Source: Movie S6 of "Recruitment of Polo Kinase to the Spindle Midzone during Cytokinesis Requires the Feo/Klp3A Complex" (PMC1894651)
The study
The authors film GFP-tagged proteins in dividing Drosophila S2 tissue culture cells (DMEL strain) and use RNA interference to deplete kinesins and microtubule-associated proteins, asking what each contributes to protein localization during cytokinesis.

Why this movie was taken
It is the control for a matching film of cells depleted of the microtubule-associated protein Feo. The cell is from a line expressing Pav::GFP, a GFP-tagged form of Pavarotti, a plus-end directed kinesin motor (the fly counterpart of MKLP1). There is one greyscale panel; brightness reports Pav::GFP only, with no separate marker for DNA, microtubules or cell outline. Recording starts in prometaphase. Spinning disk confocal, 100x lens, 25°C; images are described as maximum projections of 10 sections 1 µm apart. One frame every 30 s, 52 frames, so about 25 min. No clock or scale bar is visible in the frames supplied.

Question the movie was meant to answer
Where is Pav::GFP in an untreated cell as it divides, and how do its position, extent and brightness change over time?

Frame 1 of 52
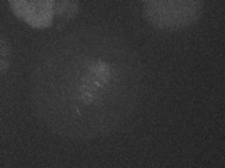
A Drosophila S2 cell is in mitosis, and the film follows one of the motors it will use to split in two. Pavarotti is a plus-end directed kinesin. In other work it pairs with a RacGAP to form centralspindlin, which gathers where antiparallel microtubules overlap after chromosomes separate, helps build the central spindle, and promotes furrowing through Rho signalling. Feo, the fly PRC1 relative, bundles those overlaps. This untreated cell sets the normal timing and pattern against which Feo-depleted cells will be judged.

At the moment Pav::GFP is mostly dispersed through the cytoplasm, whose faint glow gives the cell a round outline without a furrow. It is modestly enriched in an elongated central haze, probably the spindle region. Within it lie a few short, roughly parallel streaks running across the haze's long axis, and another lies just beyond its end. These are probably small microtubule bundles carrying the motor; if they follow the spindle axis, the haze spans the equator, though without a tubulin marker that is a guess. In other S2 cells Pavarotti is diffuse through metaphase and gathers on equatorial overlaps in early anaphase (PMC4838857), so these streaks suggest a cell later than the stated prometaphase, although no compact midzone band exists. Neighbouring cells hold Pav::GFP in bright, rounded compartments, probably interphase nuclei; the filmed cell has no such compartment, consistent with nuclear breakdown having released it.

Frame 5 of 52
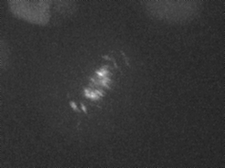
The cell is pulling Pav::GFP out of its cytoplasmic pool and onto the young central spindle. Within two minutes the faint streaks become a bright equatorial band of short, parallel bundles while the surrounding cytoplasm dims, so recruitment, not new synthesis, best explains the gain. In other work, falling Cdk1 activity at anaphase lets centralspindlin bind microtubules (PMC6398982), and its plus-end motility carries it to antiparallel overlaps, which Feo probably helps bundle here. Loading this fast suggests that the cell is at or just past anaphase onset, though chromosomes are unlabelled.

Separate bundles flank the band. The pair on one side brightens first, and its members draw together and shift inward; fainter, curved ones appear later on the other side. They are probably peripheral microtubules reaching toward the equatorial cortex, where Pavarotti could promote Rho signalling. The band also shortens across the equator, perhaps through lateral bundling or early constriction, but no furrow outline is visible.

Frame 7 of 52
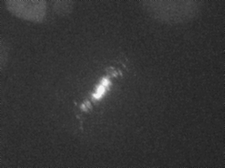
The cell is focusing Pavarotti into a compact midzone. Over this minute the band narrows along the presumed spindle axis and shortens across the equator, mostly tightening first, then brightening sharply in the last 30 s. Neighbouring nuclei do not brighten, so this is probably real local concentration; the centre looks saturated, hiding the full gain. Plus-end-directed walking and centralspindlin clustering probably draw the motor toward the middle of the antiparallel overlaps, while Feo and other crosslinkers may pull bundles together sideways.

The peripheral bundles join the same plane. The early pair moves closer to the core, and on the other side the curved, splayed bundles give way to several short, parallel ones in line with the band. Pavarotti now marks a nearly continuous equatorial line, as expected if peripheral overlaps also come into register. Inward movement on both sides makes early constriction more plausible, but lateral bundling could do the same, and the cortex is unlabelled.

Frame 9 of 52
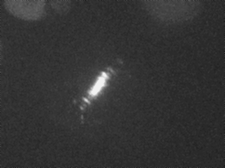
The cell is gathering its peripheral bundles into the central spindle. The Pav::GFP core fills in its gap, becoming an almost continuous bar, and lengthens slightly across the equator even as the whole row of bundles shortens. This fits flanking bundles joining the core. On both sides the blurred bundles first sharpen into discrete streaks; then one streak comes to abut the core on one side, while a single bright streak stays separate on the other, with weaker ones outside it. The missing inner streak of that early pair has probably merged, though it could have faded.

Sharpening probably reflects Pavarotti concentrating on better-aligned overlaps. Crosslinking could zip neighbouring bundles together, while an ingressing cortex could push them inward. Shortening from both ends strengthens the case for early furrowing, but loss of faint outer bundles would contribute too. A few outlying bundles remain, some tilted, perhaps following microtubules toward the cortex.

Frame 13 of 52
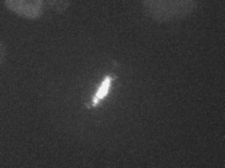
The cell is drawing its remaining peripheral bundles inward and packing them into the central spindle, most likely because the cortex is now constricting. Over two minutes, the bright Pav::GFP streak that stood apart closes its gap with the core, first as one of a closely spaced pair and then as a lobe attached to its end. The outlying bundles beyond both ends also step steadily inward, dimming as they go, while a tilted pair on one side fades early. The row therefore shortens by real movement, not just by loss of outer bundles.

Convergence from opposite sides favours an ingressing furrow over lateral zippering alone, although crosslinkers could still fuse bundles once they are close, and the cortex itself remains unseen. Dimming could mean that Pavarotti leaves or that weak overlaps disassemble. The saturated core becomes smoother, hiding its separate bundles, so this movie cannot show whether the lost motor transfers there.

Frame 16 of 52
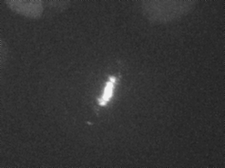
The cell now holds its central spindle at nearly constant length across the equator, after two minutes of inward packing. Pavarotti stays on the same set of overlaps, but they shift against one another. The formerly separate lobe first blends into the core, then a distinct lobe shows at each end, so bundles that looked merged probably remain individual units held by crosslinkers. The end that gained that lobe swings along the spindle axis more than the opposite end, tilting the row while neighbouring nuclei stay put; uneven cortical pull or spindle rotation could do this.

Beyond that same end, a new Pav::GFP spot appears within 30 s, well outside the row, and strengthens into a short streak roughly parallel to the spindle axis. In other S2 cells antiparallel bundles form late beside the equatorial cortex and are later pulled into the main midzone (PMC6398982), so this is probably such a satellite overlap. Over the next minute it moves outward by about a tenth of the row's length, and the faint mark beyond the opposite end also edges out, so the inward drift of the peripheral bundles has stopped and slightly reversed. If the spot belongs to this cell, the cortex there still lies outside the row, and bundle convergence alone was weak evidence for furrowing.

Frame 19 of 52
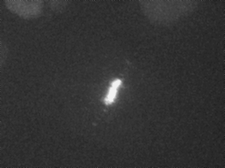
The cell keeps compacting its central spindle, more probably by zipping bundles together than by being squeezed from outside. Over 90 s the Pav::GFP row shortens only slightly across the equator. Its end lobes blend into the bright core and small streaks reappear at one edge, as if crosslinkers were packing neighbouring overlaps more tightly. A faint spot just beyond that end remains separate.

The outermost marks do not follow the row inward. The late peripheral spot dims but keeps its distance, and a faint streak beyond the opposite end stays equally far out. If these mark overlaps near the equatorial cortex, the furrow has hardly ingressed here, although the cortex is unlabelled.

Row and outer marks shift together along the presumed spindle axis while neighbouring nuclei stay largely in place. This supports the late spot belonging to this cell and suggests that the whole midzone is mechanically linked, or that the cell itself moves. Unequal polar contractility, known from other dividing cells, could cause such a shift.

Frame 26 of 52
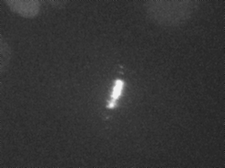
The cell resumes drawing its outlying overlaps inward, and the central spindle takes some of them in. Over three and a half minutes, the Pav::GFP spot just beyond one end reaches the row and merges into a cluster of short streaks, which then condenses into a lobe. Fainter marks farther out also lie closer in on both sides, though the late peripheral spot is too dim to follow continuously. The whole equatorial span therefore shrinks while the row itself does not, probably because bundles added at that end offset tightening elsewhere.

Inward movement from both sides again favours furrow ingression, so the stalled outer marks of the last note were a pause. Crosslinker zippering remains possible, since the cortex is unlabelled.

Row and outer marks rotate together while neighbouring nuclei stay nearly still, which supports a mechanically linked midzone in a turning spindle or cell. Pavarotti has not yet collapsed into a compact midbody-like focus.

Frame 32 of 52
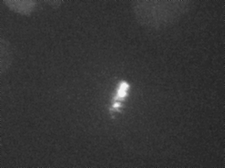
The cell gathers its last peripheral overlaps from one side at a time, and the midzone compacts unevenly. Over the first two minutes or so, the faint Pav::GFP marks beyond one end step inward, cap the row and disappear into it. The mark beyond the opposite end stays well clear through this time, then approaches only in the last minute. The whole equatorial span has shrunk substantially, so this sequence suggests a furrow advancing first on one side, as known in other animal cells. One-sided zippering or fading of the outermost overlaps could also contribute.

At the late-closing end, Pavarotti's lobe loosens from the core into several short, partly tilted streaks, while the brightest stretch shortens toward the other end. This supports bundles remaining distinct after joining. Cortical forces may be shearing weakly linked bundles, or Pavarotti may be thinning between them. The row swings one way and then back, so its turning is more a rocking than steady rotation. Pavarotti still has not formed a compact midbody-like focus.

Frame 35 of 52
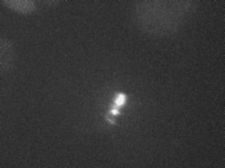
The cell is resolving its central spindle into fewer, tighter overlap clusters. In the first 30 s the Pav::GFP row shortens at both ends: the last isolated mark at the late-closing end closes up against the row, and the opposite end moves inward. Span then changes little while Pavarotti is rearranged inside it. The saturated core rounds up, and the inner tilted streaks collapse into one compact lobe, joined to the core by a dimmer bridge. Crosslinkers and centralspindlin clustering probably zip neighbouring overlaps together, so the loosening I described looks like a stage in repacking rather than lasting shear. A faint, splayed outer bundle still lags, and no single midbody-like focus exists.

During the last minute the whole row slides toward that lagging end. A one-sided furrow could push it that way, but one neighbouring nucleus moves in parallel while another stays put. That argues against simple stage drift and makes movement of the cell with its neighbour equally plausible.

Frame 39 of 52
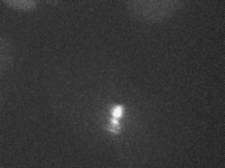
The cell keeps its midzone as a set of linked overlap bundles, not yet a single midbody-like focus. Over the first minute Pav::GFP's compact lobe dims and opens into a stack of short, tilted streaks, continuous with the outermost bundle. In the last 30 s the inner part of the stack brightens again, closer to the saturated core, and the row shortens slightly. I read that lobe too firmly as zippered overlaps: Pavarotti's bundles can apparently separate and regroup, or rotation in depth changed how they superimpose in the projection. Crosslinkers probably keep them attached while they slide, with the core remaining the most stable cluster.

The row also swings upright and moves further toward its late-closing end, while the nearest neighbouring nucleus moves the opposite way. This weakens my suggestion that the two cells travel together. Unequal furrow pull, or the daughters shifting around the midzone, is more plausible, though the cortex is unlabelled.

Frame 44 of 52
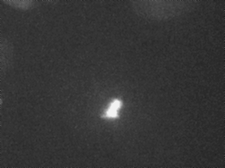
The cell now closes up its lagging side, packing the midzone into one short, dense block that is probably the forerunner of a midbody. For the first two minutes the Pav::GFP row hardly changes length; most of the loss, only about a tenth of the row, comes in the last 30 s. The whole row meanwhile moves back, with the late-closing end travelling about twice as far as the opposite end. This reverses the row's earlier slide, as expected if a slower furrow side is catching up, though the cortex is unlabelled.

The outermost bundle reorients against the row's own tilt, so it probably pivots on a loose attachment before joining. In the last 30 s the lobe and inner streaks abruptly become as bright as the core, roughly doubling the brightest area. Neighbouring nuclei do not brighten, so squeezing and crosslinking probably concentrate Pavarotti there, though bundles overlapping in the projection may add to the jump and saturation hides any remaining gaps. One splayed bundle end still protrudes, so compaction is incomplete.

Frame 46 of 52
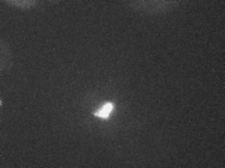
The cell is locking its last splayed bundle into the dense midzone block, which is becoming more compact and midbody-like. Over this minute the block shortens a little more, mostly in the first 30 s, while the protruding Pav::GFP tail brightens and thickens into a broad-based wedge. Pavarotti may be accumulating along that bundle, or neighbouring overlaps may be zipping onto it; overlap in the projection could also contribute.

The tail now turns in the same direction as the block, whereas the outermost bundle earlier pivoted against the row's tilt. This suggests that the loose attachment has stiffened, probably through crosslinking and squeezing by the furrow, although the cortex is unlabelled.

The whole block also moves sideways. One neighbouring nucleus follows, mainly in the last 30 s, but another barely moves that way, so shifting cells explain this better than stage drift. No daughter nuclei are clearly enriched in Pav::GFP, so the film shows no return of the motor to nuclei yet.

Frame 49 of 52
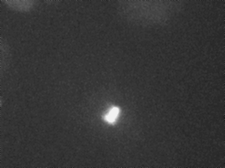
The cell takes up its last splayed bundle, leaving Pavarotti in one blunt-ended block, the most midbody-like form so far. Over 90 s the Pav::GFP tail first thins and dims at its tip, then shrinks to a low shoulder, with the clearest shortening in the last 30 s. The body of the block does not narrow along the presumed spindle axis as the tail goes, so the bundle has probably swung into register with its neighbours through crosslinking, although Pavarotti could have left its tip or the tail could have tilted in depth.

The block barely shortens across the equator meanwhile, so furrow squeezing alone explains this step poorly; ingression may be slowing near its limit, but the cortex is unlabelled. The block also reverses its last move: it slides back by roughly a third of its length and turns back through nearly the angle it had gained. One neighbouring nucleus advances toward it while another stays nearly put, again favouring shifting cells over stage drift. Such a swing there and back looks like a midzone rocked by its daughters rather than pushed steadily one way. Pavarotti remains an elongated block without a visible ring, which saturation could hide.

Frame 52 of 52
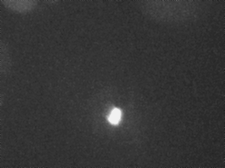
The cell ends the film with Pavarotti packed into a single, rounded, midbody-like body. Over 90 s the last tapered Pav::GFP shoulder shrinks to a trace, and the block goes on turning more upright and shortens slightly across the equator. It also broadens a little along the presumed spindle axis, mostly by 51. Bundles may be repacking side by side as the furrow nears its limit, but rotation in depth or more motor could also widen a saturated signal.

The block's sideways movement slows and essentially stops in the last minute, while one neighbouring nucleus travels the same way much farther and does not stop, so the two are not rigidly coupled.

Pavarotti thus stays at the midzone throughout, condensing from separate overlaps into one focus, the control pattern for judging Feo depletion. The faint surrounding haze shows no clear daughter nuclei, and neither a midbody ring nor completed furrowing or abscission can be seen.

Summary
Pavarotti is a plus-end-directed kinesin. In other work, it forms centralspindlin, which clusters on antiparallel microtubule overlaps, helps build the central spindle and signals for furrowing. At the start, this round cell holds most Pav::GFP in its cytoplasm, with faint streaks in the presumed spindle region. By 2 min it has loaded the motor onto an equatorial band while the cytoplasm dims, so it was probably already near anaphase onset. By 3–4 min the band narrows and fills in. Flanking bundles converge until about 6 min; to about 9 min the outermost ones stall and drift slightly outward, then inward movement resumes by 12.5 min. One side closes by about 15 min and the other lags. Between 15 and 19 min bundles at the lagging end loosen and regroup. By 21.5 min they pack into a dense block, which swings one way and back and is a rounded, midbody-like body by 25.5 min. Crosslinking and furrow squeezing probably drive this together, but the cortex is unlabelled.

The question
In this untreated cell, Pav::GFP moves from a diffuse pool (frame 1) to an equatorial band by frame 5, becomes a compact bar with peripheral bundles by frames 7–13, and remains at the midzone to the end. The bright row is already shortening by frame 13, changes little to about frame 38, then falls to roughly 60% of its frame-13 length by frame 52 (frames 44 and 52 show the late packing). Local brightness rises steeply to about frame 8. Saturation hides its true peak, but the measurable midzone signal then falls by about a quarter by frames 34–40, and the saturated core shrinks to about a third of its area by frame 40, while a neighbouring nucleus keeps its brightness, so bleaching is unlikely. The core regains most of that area in the late packing. In the matching Feo-depleted film Pav::GFP also reaches the midzone and ends in one compact body, so Feo is not essential for loading it. One cell gives no measure of variation.

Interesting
First, closure is lopsided: overlaps beyond one end are taken up minutes before those beyond the other, and the midzone ends displaced toward the late side. The furrow may ingress unequally and push the spindle. I am fairly sure of the sequence, less of the cause. Filming Pav::GFP with a membrane or myosin marker in many cells would test it.

Second, a peripheral spot appears at 6.5 min, well after the band forms, moves outward for about 2 min and then inward as it fades. In other S2 cells, satellite midzones form near the cortex and are pulled into the main one (PMC6398982); this spot may be one. Confidence is moderate, since projection could bring in other structures. Tubulin, Feo and cortical markers in single sections would test it.

Third, bundles that look merged come apart and regroup (15.5–19 min), so crosslinks may allow sliding before locking. Confidence is low to moderate because rotation in depth could mimic this. Unsaturated three-dimensional imaging, with photobleaching to measure motor exchange early and late, would test it.

